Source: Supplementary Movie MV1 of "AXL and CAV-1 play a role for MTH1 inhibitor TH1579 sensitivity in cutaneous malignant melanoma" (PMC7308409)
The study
MTH1 is an enzyme that removes oxidised nucleotides from the nucleotide pool. The authors treat human melanoma cell lines with TH1579, or knock down MTH1, and examine proliferation, division, oxidative stress and survival.

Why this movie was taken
It belongs to a set of four (MV1 to MV4) following A375 cells (BRAF mutant) and A375VR4 cells (a vemurafenib-resistant subline of A375), with or without TH1579 (250 or 500 nM). The cells stably express histone H2B-GFP, which labels chromatin, shown here in greyscale as a single panel. The caption does not say which line or treatment this file shows; from the file order it may be A375 with the DMSO control, but this is unsure. The printed clock (read as h:min) runs from 00:00 to 24:00 over 145 frames, about 10 min apart. No scale is given.

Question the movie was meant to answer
How do individual cells enter and pass through mitosis, how long does it take, and what becomes of each cell and its nucleus afterwards?

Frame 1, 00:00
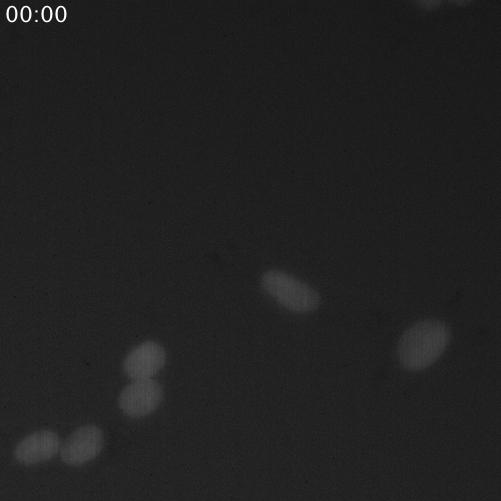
These melanoma cells are all in interphase as filming starts: each of the six whole nuclei is a smooth oval with dim, fairly even H2B-GFP, so chromatin is decondensed and no chromosomes or metaphase plates have formed. H2B is built into nucleosomes, so the label follows the DNA itself, while cytoplasm, spindle and cell borders stay unseen.

In a normal division, chromatin compacts and brightens, the nuclear envelope breaks down, and spindle microtubules gather the chromosomes into a plate. The spindle checkpoint delays anaphase until kinetochores are attached; sister chromatids then separate and two nuclei re-form. In many cultured human lines this takes about an hour, so 10-min sampling should resolve the main steps. Mutant BRAF drives the A375 lineage through repeated cycles, and the series asks whether TH1579 prolongs mitosis or leads to abnormal nuclei or death. This file may be the untreated baseline, but that is unconfirmed.

Four of the nuclei lie in two close pairs of similar size, probably sisters from recent divisions, although neighbours could simply have met. The solitary rounder nucleus is larger, perhaps because it has replicated its DNA, or because its cell is more spread. None looks fragmented or shrunken, so there is no sign of nuclear damage or death yet.

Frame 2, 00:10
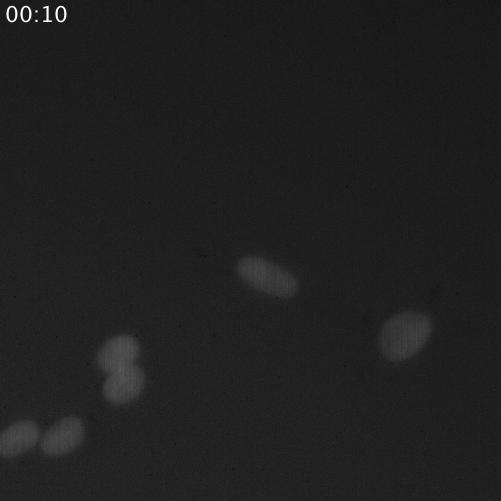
All six cells remain in interphase: H2B-GFP is still dim and even in smooth-edged nuclei, so none has begun visible chromosome condensation in these 10 minutes. Nearly the whole field shifts together, most likely because the stage moved, so that displacement is not migration, and the nuclei lost at the top edge simply left view.

Beyond this shared shift, the two touching nuclei draw closer and turn slightly around each other, until their outlines overlap. Their cells are probably jostling as actomyosin and microtubule forces reposition the nuclei. Their chromatin has not fused as far as this view shows: a notch still marks two bodies, and overlap in projection could look the same. Without a membrane marker, they could also share one binucleate cell, an alternative to the sister-cell reading. The elongated nucleus moves a little on its own too, perhaps with a crawling cell, while the lower pair keeps its spacing.

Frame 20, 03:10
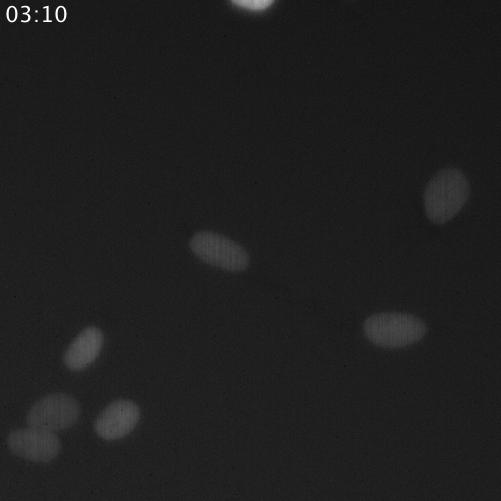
The cells spend these three hours migrating and reshaping in interphase, and no division is seen in the field. The touching nuclei stay in contact until about 01:40, part by 02:10, and end well separated. This argues against fusion and makes the shared binucleate cell less likely; they are most simply two cells crawling apart, whether or not they are sisters.

Meanwhile the lower pair, if it is the same two nuclei, rearranges from side by side to overlapping, and both look broader and dimmer. Their cells have probably spread and flattened, thinning the chromatin seen from above. The large solitary nucleus elongates, probably as its cytoskeleton pulls along one axis, and another cell crawls in from the right while its neighbours barely shift, so stage movement cannot explain it.

The exception is a much brighter nucleus at the top edge. Its chromatin may be condensing for mitosis, but with most of it out of view, high H2B-GFP expression or a dying, compacted nucleus is equally possible.

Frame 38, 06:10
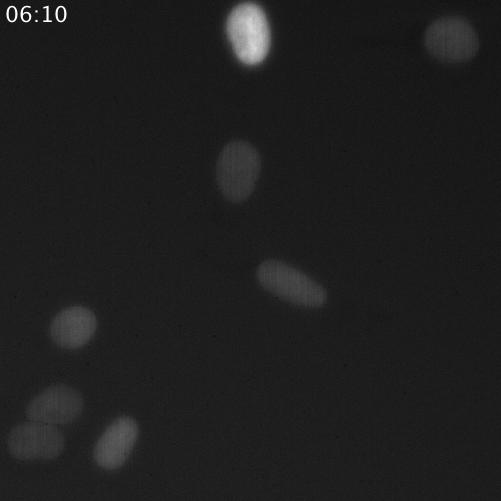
All the cells in view stay in interphase and keep crawling: every nucleus remains a smooth oval, with no chromosome plate or separating chromatids. With only about eight cells, six hours without a visible division does not yet imply a cell-cycle block.

The very bright nucleus is now whole, correcting the earlier suspicion of mitosis or death: it is normal-sized and oval, and has stayed bright for three hours, far longer than normal prophase. Its cell most likely just carries more H2B-GFP, as expression often varies between cells of a stable line.

Migration is directional but uneven. The middle cell barely moves until 03:40, then its nucleus rounds, swings its long axis around and travels along that axis, probably as the cell repolarises and its cytoskeleton turns the nucleus. The upper-right cell runs fast, then slows after about 05:10, while the right-hand cell crawls steadily inward with a narrowing nucleus. The lower-left group barely shifts, so these are real cell movements.

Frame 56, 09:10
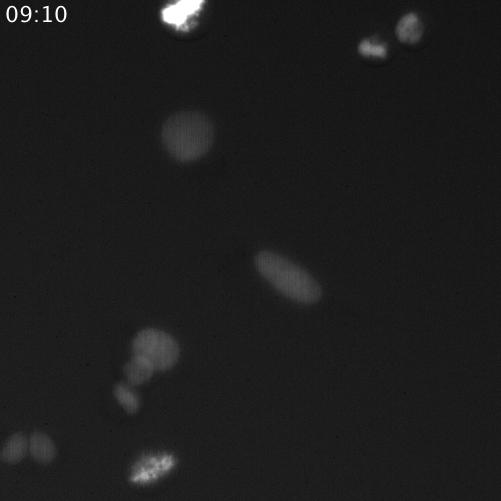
Five cells enter mitosis in these three hours and three separate their chromatids, so this field was cycling, as the earlier caution about a block allowed. The two touching lower-left cells go quickly: one passes from smooth chromatin at 08:00 to two masses at 08:30, the other from smooth at 08:20 to two masses at 09:00. That near-synchrony fits sisters, although their brighter neighbour also condenses by 08:40.

The upper-right cell is slower. Its chromosomes have condensed by 07:10 and form a plate-like band by 07:20, yet the band only rocks and changes width until 08:50. Most chromosomes therefore reached the spindle equator promptly, and the long wait falls just before anaphase, probably because the spindle checkpoint still sensed a few faulty attachments. At 09:00 the band has become two parallel bars of equal area and equal total H2B-GFP, so there is no gross unequal segregation; their unlike shapes at 09:10 most likely reflect different tilts.

The brighter lower neighbour holds its chromosomes in a ragged plate from 08:50, still undivided at 09:10. The high-expressing cell, smooth until 08:50, has very bright, ragged chromatin by 09:00, most likely mitotic but cut by the edge. The three remaining large nuclei stay smooth.

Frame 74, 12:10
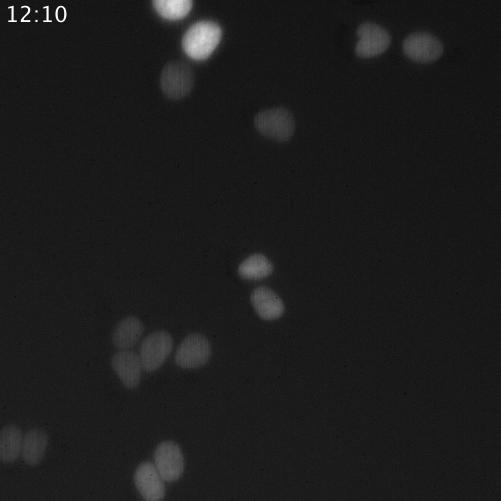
The rest of the field now completes mitosis: the five undivided cells each produce two daughters, giving sixteen nuclei from eight parents. All eight separate their chromatids within three hours (08:30 to 11:30), so this small group is partly synchronous, perhaps through shared ancestry or pre-filming treatment.

The lower neighbour separates by 09:30 and the high-expressing cell by 09:40. The large lower-left nucleus and the round upper one are smooth at 09:20, granular at 09:30 and plate-like by 09:40; the first reaches anaphase by 10:10, the second by 10:20. The elongated nucleus broadens first, probably as its cell retracts and rounds, then condenses by 10:50, holds a plate from 11:00 and has two masses at 11:30. These brisk transitions, about 40 to 50 minutes each, suggest the spindle checkpoint was satisfied promptly.

Daughter chromatin then decondenses and nuclei enlarge. The two dim daughters of one lower-left cell overlap almost completely around 10:00 and part again by 10:30, so they cross in projection rather than fuse. The upper-right sisters end similar in size, though one becomes notched after that slower mitosis. No micronuclei or death are visible, compatible with untreated cells but not proof.

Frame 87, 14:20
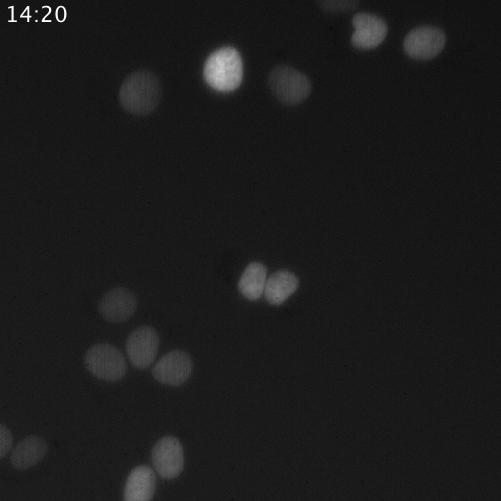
The daughter cells are now in early interphase, probably G1, rebuilding their nuclei and starting to move; none re-enters mitosis. Many nuclei enlarge, most clearly the dim upper pair, as chromatin probably continues to decondense, nuclear pores import protein and the cells respread.

The cells' movements diverge. The two dim upper cells crawl separately, the right-hand one moving mainly after 12:50, and the left members of the lower-left cluster part, suggesting independent cells. The central pair instead closes its gap by 12:30, then swings from end to end to side by side by about 13:40. These youngest sisters may still be joined by a midbody, but H2B-GFP cannot show this or exclude a binucleate cell.

One bright daughter crawls out of view by 13:20, so its loss is not death. The upper-right nucleus keeps its notch about five hours after division, suggesting a stable shape defect, perhaps from uneven nuclear reassembly or cytoskeletal indentation. No micronuclei or fragmentation are visible.

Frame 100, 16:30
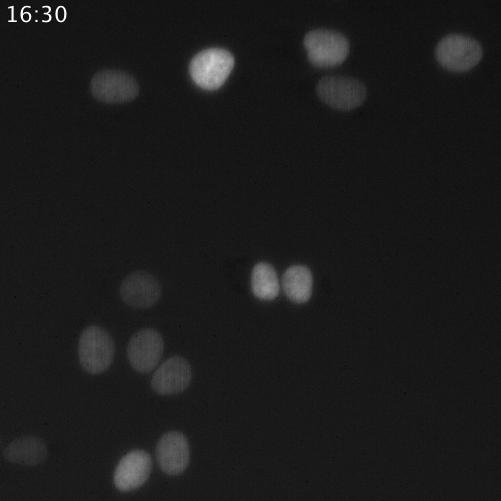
The daughter cells remain in interphase, mainly crawling and reshaping: every nucleus in view stays smooth-edged, and none re-enters mitosis. At roughly five to eight hours after division they are probably in G1 or early S phase, which H2B-GFP cannot separate.

The upper-right sisters crawl apart, more than doubling their spacing, so they are most likely separate cells. The notched nucleus heads inward fastest after 15:50, while its notch becomes shallow and the nucleus broadens. This weakens the earlier reading of a stable shape defect; respreading or changing cytoskeletal pressure probably smooths the envelope. The dim neighbour crawls toward it, then slows once their nuclei meet at about 15:30 to 15:40, perhaps from contact between the cells.

The central sisters turn parallel and open a narrow gap by 16:30, but a shared cell is still possible. Two nuclei at the edges leave view while partly cut off, so their loss does not indicate death. No micronuclei or fragmentation are visible.

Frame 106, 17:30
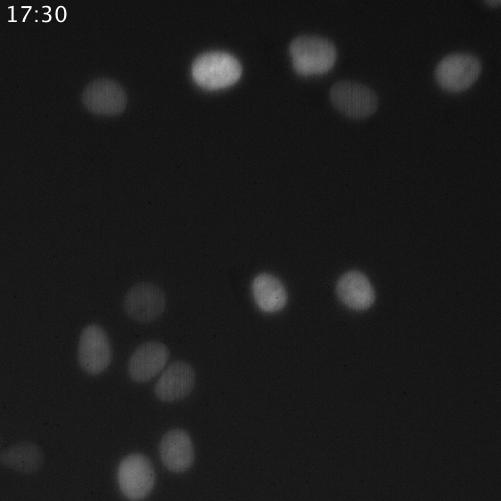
The central sisters now pull apart, so they are most likely two separate cells about six hours after their division, and the binucleate alternative becomes much less likely. Their centre-to-centre distance grows more than twofold, fastest between about 16:40 and 17:10 and slower after that. The right-hand sister does nearly all the travelling while the left one mostly turns in place. This one-sided movement fits a cell that has polarised and is crawling away, perhaps once a remaining midbody link was cut, though H2B-GFP cannot show that link.

The notched nucleus and its dim neighbour also move apart in opposite directions, so their meeting was brief. The notched nucleus keeps a shallow indentation, so its shape has not fully smoothed. The bright cell's nucleus lengthens along a new axis, probably as its cytoskeleton reorients.

All whole nuclei remain in interphase, with no second mitosis, micronuclei or fragmentation visible. Another cell begins to enter at the upper-right corner from about 17:00.

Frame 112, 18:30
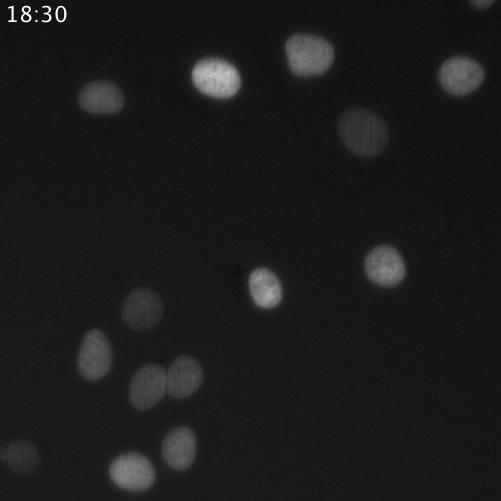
The cells continue in interphase, crawling and changing how they spread, with no second mitosis. The clearest case is the dim neighbour of the notched nucleus: it crawls away mostly before about 18:00, then slows as its nucleus becomes rounder, broader and dimmer. Its nuclear area grows by about two fifths while its total H2B-GFP rises less than a tenth, so the cell has probably flattened as it slowed, spreading nearly the same chromatin label over more area. DNA replication can also enlarge a nucleus, but would not by itself explain the dimming.

The central sisters keep separating, again mainly because the right-hand one travels. Its nucleus rounds and enlarges slightly while its sister's stays small and oval. Their total H2B-GFP is nearly equal, so they probably differ in spreading rather than DNA content.

In the lower-left cluster, two touching nuclei pivot around each other, mostly after 18:00, and the brighter nucleus below turns its long axis by roughly a right angle, probably under cytoskeletal pull. The notched nucleus has lost its deep indentation but keeps an angular, flattened side. A nucleus re-enters at the left edge beside the dim lower-left one at about 17:40, most simply its sister, which had slipped out of view. No micronuclei or fragmentation are visible.

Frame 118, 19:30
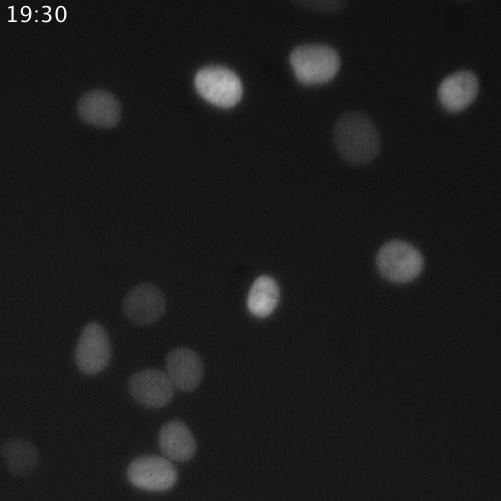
The cells stay in interphase, about 8 to 11 hours after their divisions, and mostly reposition against their neighbours. In the lower-left cluster, the bright bottom cell crawls steadily sideways until its nucleus meets the one above, by about 19:00, and then they stay in contact. The touching pair above keeps pivoting: the left nucleus swings its long axis from upright to nearly level. A smooth boundary still separates the nuclei in both pairs, so nothing suggests fusion.

Several lineages also keep accumulating reporter. By 19:30 the once-notched nucleus carries about four times the total H2B-GFP it had soon after division, and its sister and the central pair have at least doubled theirs, while the bright cell and the dim lower-left one change little. A fourfold rise exceeds what replicating DNA alone could add, so these cells are probably making more H2B-GFP; brightness here is not a measure of DNA content or condensation.

The right-hand central sister travels less after about 18:50, while its nucleus broadens and dims a little, which again fits a cell flattening as it slows. Its sister stays compact and bright and only tilts. The once-notched nucleus keeps an angular, flattened side. No mitosis, micronuclei or fragmentation is visible; another dim nucleus begins entering at the top edge from about 19:10.

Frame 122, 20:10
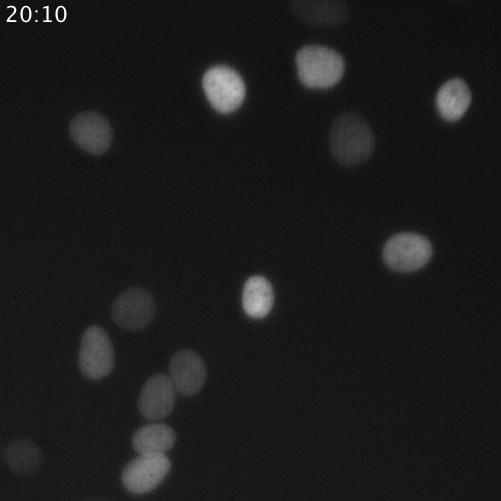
The lower-left cells rearrange in interphase until four of their nuclei form a chain. The left nucleus of the touching pair moves down and swings its long axis from nearly level to upright, mostly by 19:50, undoing its earlier turn. The nucleus below rotates the opposite way, from upright to level, over the same period. By 20:00 the two lie almost end to end, though a thin dark seam still separates them. The bright bottom nucleus tilts while staying in contact. Opposite, simultaneous turns suggest the crowded cells are pushing or pulling on one another, but each cytoskeleton could also turn its own nucleus independently.

Elsewhere, the dim upper-left cell crawls toward this cluster. The right-hand central sister resumes a little travel while its nucleus becomes oval, but its area stays the same, so the earlier broadening has not reversed; the nucleus has changed shape and may also have grown. The previously notched nucleus keeps its angular side. No chromosome condensation, micronuclei or fragmentation is visible.

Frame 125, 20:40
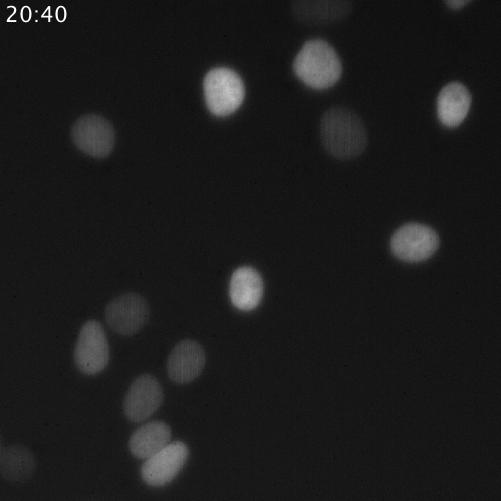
The lower-left chain loses its top link within half an hour, so that contact was temporary and its cells remain separate. The long-touching upper pair opens a gap by 20:20, as the upper nucleus moves away and the one below shifts sideways more gradually. Both keep smooth, intact outlines, so neither fusion nor a shared cell is likely. The three lower nuclei stay lined up, with a thin seam or contact between neighbours. The bright bottom nucleus moves sideways and upward, mostly after 20:20, while its neighbour tilts to a similar angle. They stay in contact, so one cell may be turning the other's nucleus by pushing on it, although each could reorient on its own.

The central sisters also spread further apart, and now the left one travels as well, so the earlier one-sided movement was not a lasting difference between them. The previously notched nucleus turns or reshapes from broad to upright but stays angular. No chromosome condensation, micronuclei or fragmentation is visible; another nucleus begins to enter at the upper right.

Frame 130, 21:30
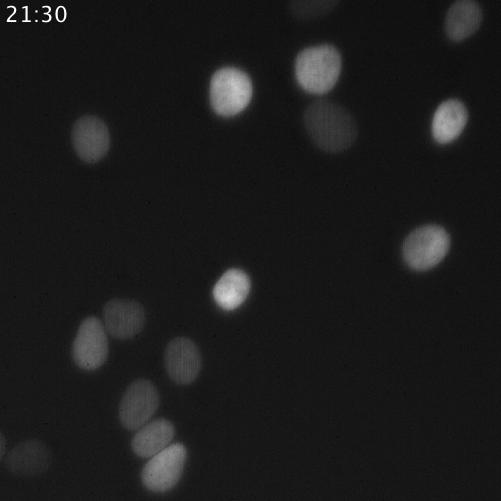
The cells stay in interphase, roughly 10 to 13 hours after their divisions, and new contacts form as fast as old ones break. The dim upper nucleus moves toward the angular one above it, tilting and broadening on the way, and the two meet by about 21:30. They touched and parted earlier too, so this is probably another brief encounter between motile cells. In the lower-left cluster, the dim upper nucleus comes back against the left one from about 21:00; tracked back, these two are sisters that had crawled apart. The nucleus above the bottom pair closes its narrow seam, tightening the three-nucleus chain.

The right-hand central sister first drifts inward until about 21:00, then reverses and moves outward while its nucleus rounds up. Its cell has probably repolarised. Its sister crawls the opposite way, so they end further apart. That sister's nucleus is rounder, slightly smaller and brighter but still smooth. Reduced spreading explains part of this, but its total H2B-GFP also keeps rising, so continued reporter synthesis contributes and no condensation is implied.

The cell at the right edge moves downward after 21:00. Two cells continue to enter at the field edges, and no micronuclei or fragmentation are visible.

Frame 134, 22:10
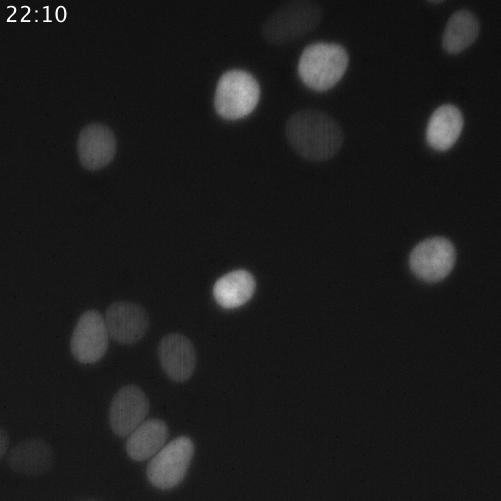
The angular nucleus and its dim neighbour part again, so their second meeting was brief too, as expected for motile cells. The dim cell does most of the travelling: its nucleus slides sideways and away, mostly after 21:40, and a clear gap separates them by 22:00. It also turns from tilted to nearly level, probably as its cytoskeleton reorients around a new direction.

The left central sister turns its nucleus toward level by about 21:50 with little net travel, while the right-hand sister's nucleus rounds slightly and ends further away.

The three-nucleus chain in the lower-left cluster holds, but its ends shift in opposite directions around a nearly stationary middle nucleus. These cells may be adhering and pulling on one another, although independent crawling is possible. Seams persist between them.

All visible nuclei stay smooth, with no chromosome condensation, micronuclei or fragmentation. The elongated dim nucleus at the top edge is now almost entirely in view and looks like another interphase cell crawling in.

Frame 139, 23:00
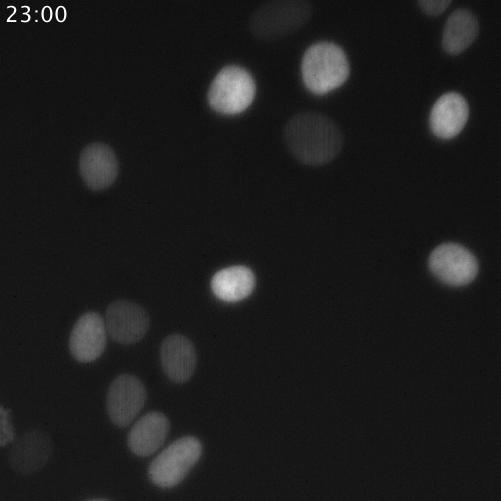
A cell at the left edge, beside the dim lower-left nucleus, is probably entering mitosis. Its chromatin edge is smooth until 22:30 but ragged and clumpy by 22:40 and stays so, as expected when chromosomes condense and the nuclear envelope breaks down. Most of it lies out of view, so a dying, fragmenting nucleus is possible. It is probably the dim nucleus's sister, which has lain beside it since their birth at 08:30 apart from about an hour out of view, so this would be a second division after roughly 14 hours, although that gap leaves its identity unproven.

Every other visible nucleus stays smooth-edged and in interphase, with no micronuclei, and the cells keep crawling. The dim upper-left cell moves steadily toward the lower-left cluster, where the bottom nucleus lengthens and tilts toward level while the two above shift away from it, so the chain loosens. The right-hand central sister travels outward again, stretching the pair's separation, and the right-edge cell reverses its earlier downward course after 22:20, probably by repolarising. The angular nucleus reshapes back toward upright, showing that its form still changes with the cell's tension.

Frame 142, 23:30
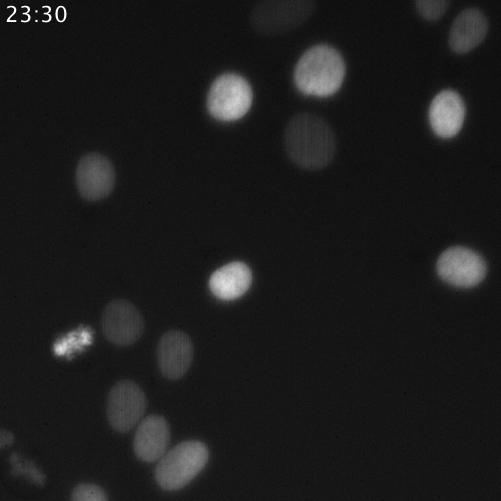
A second wave of mitosis starts, at least in the lower-left group. The cluster's left nucleus is smooth at 23:10, granular and rounder at 23:20, and a bright, ragged band by 23:30: its chromosomes condense, the nuclear envelope most likely breaks down in the last 10 minutes, and the spindle begins gathering them. Packing the same H2B-GFP into less space explains the brightening. Followed back, this cell was born in the 09:00 division, so it re-enters mitosis after about 14 hours.

The dim cell nearer the edge condenses by 23:10 and holds an uneven, plate-like band from 23:20, without visible anaphase. It was born at 08:30, so its cycle also took between 14 and 15 hours. Published tracking of control A375 cells found mean cycles of 13 to 15 hours (PMC8167853), a good match if this is that line. Its edge neighbour, probably its sister, turns from ragged chromatin to a narrow bar by 23:10, then a small, broader mass at 23:30. That sequence supports mitosis over the fragmenting death suggested earlier, possibly reaching anaphase or telophase, though most of it is out of view.

The other nuclei stay smooth, so division is not field-wide. No micronuclei are visible.

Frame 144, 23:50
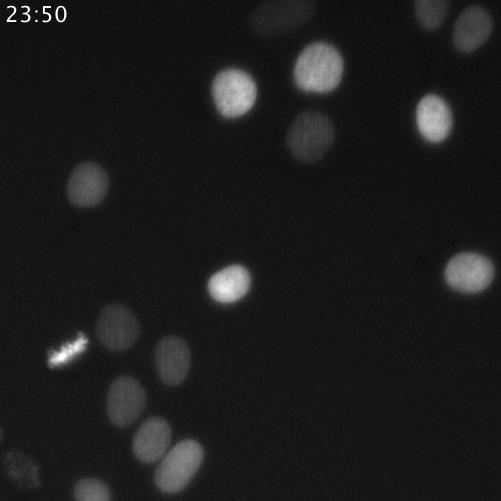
The cluster's left cell reaches metaphase: its chromosomes, a broad ragged band at 23:30, form a narrower, straighter plate by 23:40 and keep that alignment at 23:50. From smooth chromatin at 23:10 this takes about 30 minutes, so its spindle captures and aligns chromosomes efficiently. Sister chromatids have not separated, so the spindle checkpoint may still be on, or only just satisfied.

The dim mitotic cell nearer the edge has not visibly divided either. Its band broadens into a rounded, mottled mass by 23:50, after at least 40 minutes of condensation. Probably its spindle has turned so the plate is seen more face-on, although chromosomes losing alignment could look similar. Its edge neighbour has almost left view, so its outcome cannot be read.

The upper-right cell crawls inward after 23:40. The dim nucleus below the angular one shrinks slightly, perhaps because its cell is spreading less, or is starting to round up for mitosis; its chromatin has not clearly condensed. The other whole nuclei remain in interphase.

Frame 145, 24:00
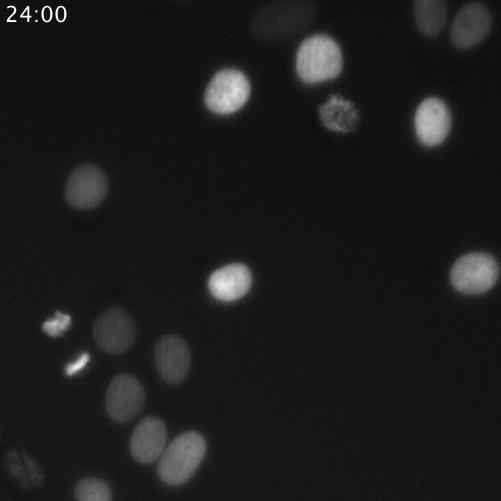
The cluster's left cell enters anaphase within these last 10 minutes: its single plate has become two separate chromatin masses, moved apart at right angles to the old plate. Its checkpoint must therefore have been satisfied, letting separase cut cohesin and the spindle pull the sister chromatids apart. From smooth chromatin at 23:10, this takes about 50 minutes. One mass is a narrow bar and the other broader, but their total H2B-GFP differs by less than a tenth, so segregation looks roughly equal and the shapes probably reflect different tilts; no bridge or lagging chromosome is visible.

The dim nucleus below the angular one turns from smooth to a smaller, brighter, ragged mass, so its earlier shrinkage probably was rounding for mitosis. Its chromosomes have condensed and its envelope has most likely broken down, extending the second wave beyond the lower-left group. It was born in the upper division at 10:20, so it returns to mitosis after just under 14 hours, while its sister, the dim upper-left cell, is still in interphase.

The dim edge cell's chromatin now shows a faint central gap, possibly early anaphase or a tilted, ring-like plate. Filming ends before either of these outcomes is known. The other nuclei stay smooth, without micronuclei.

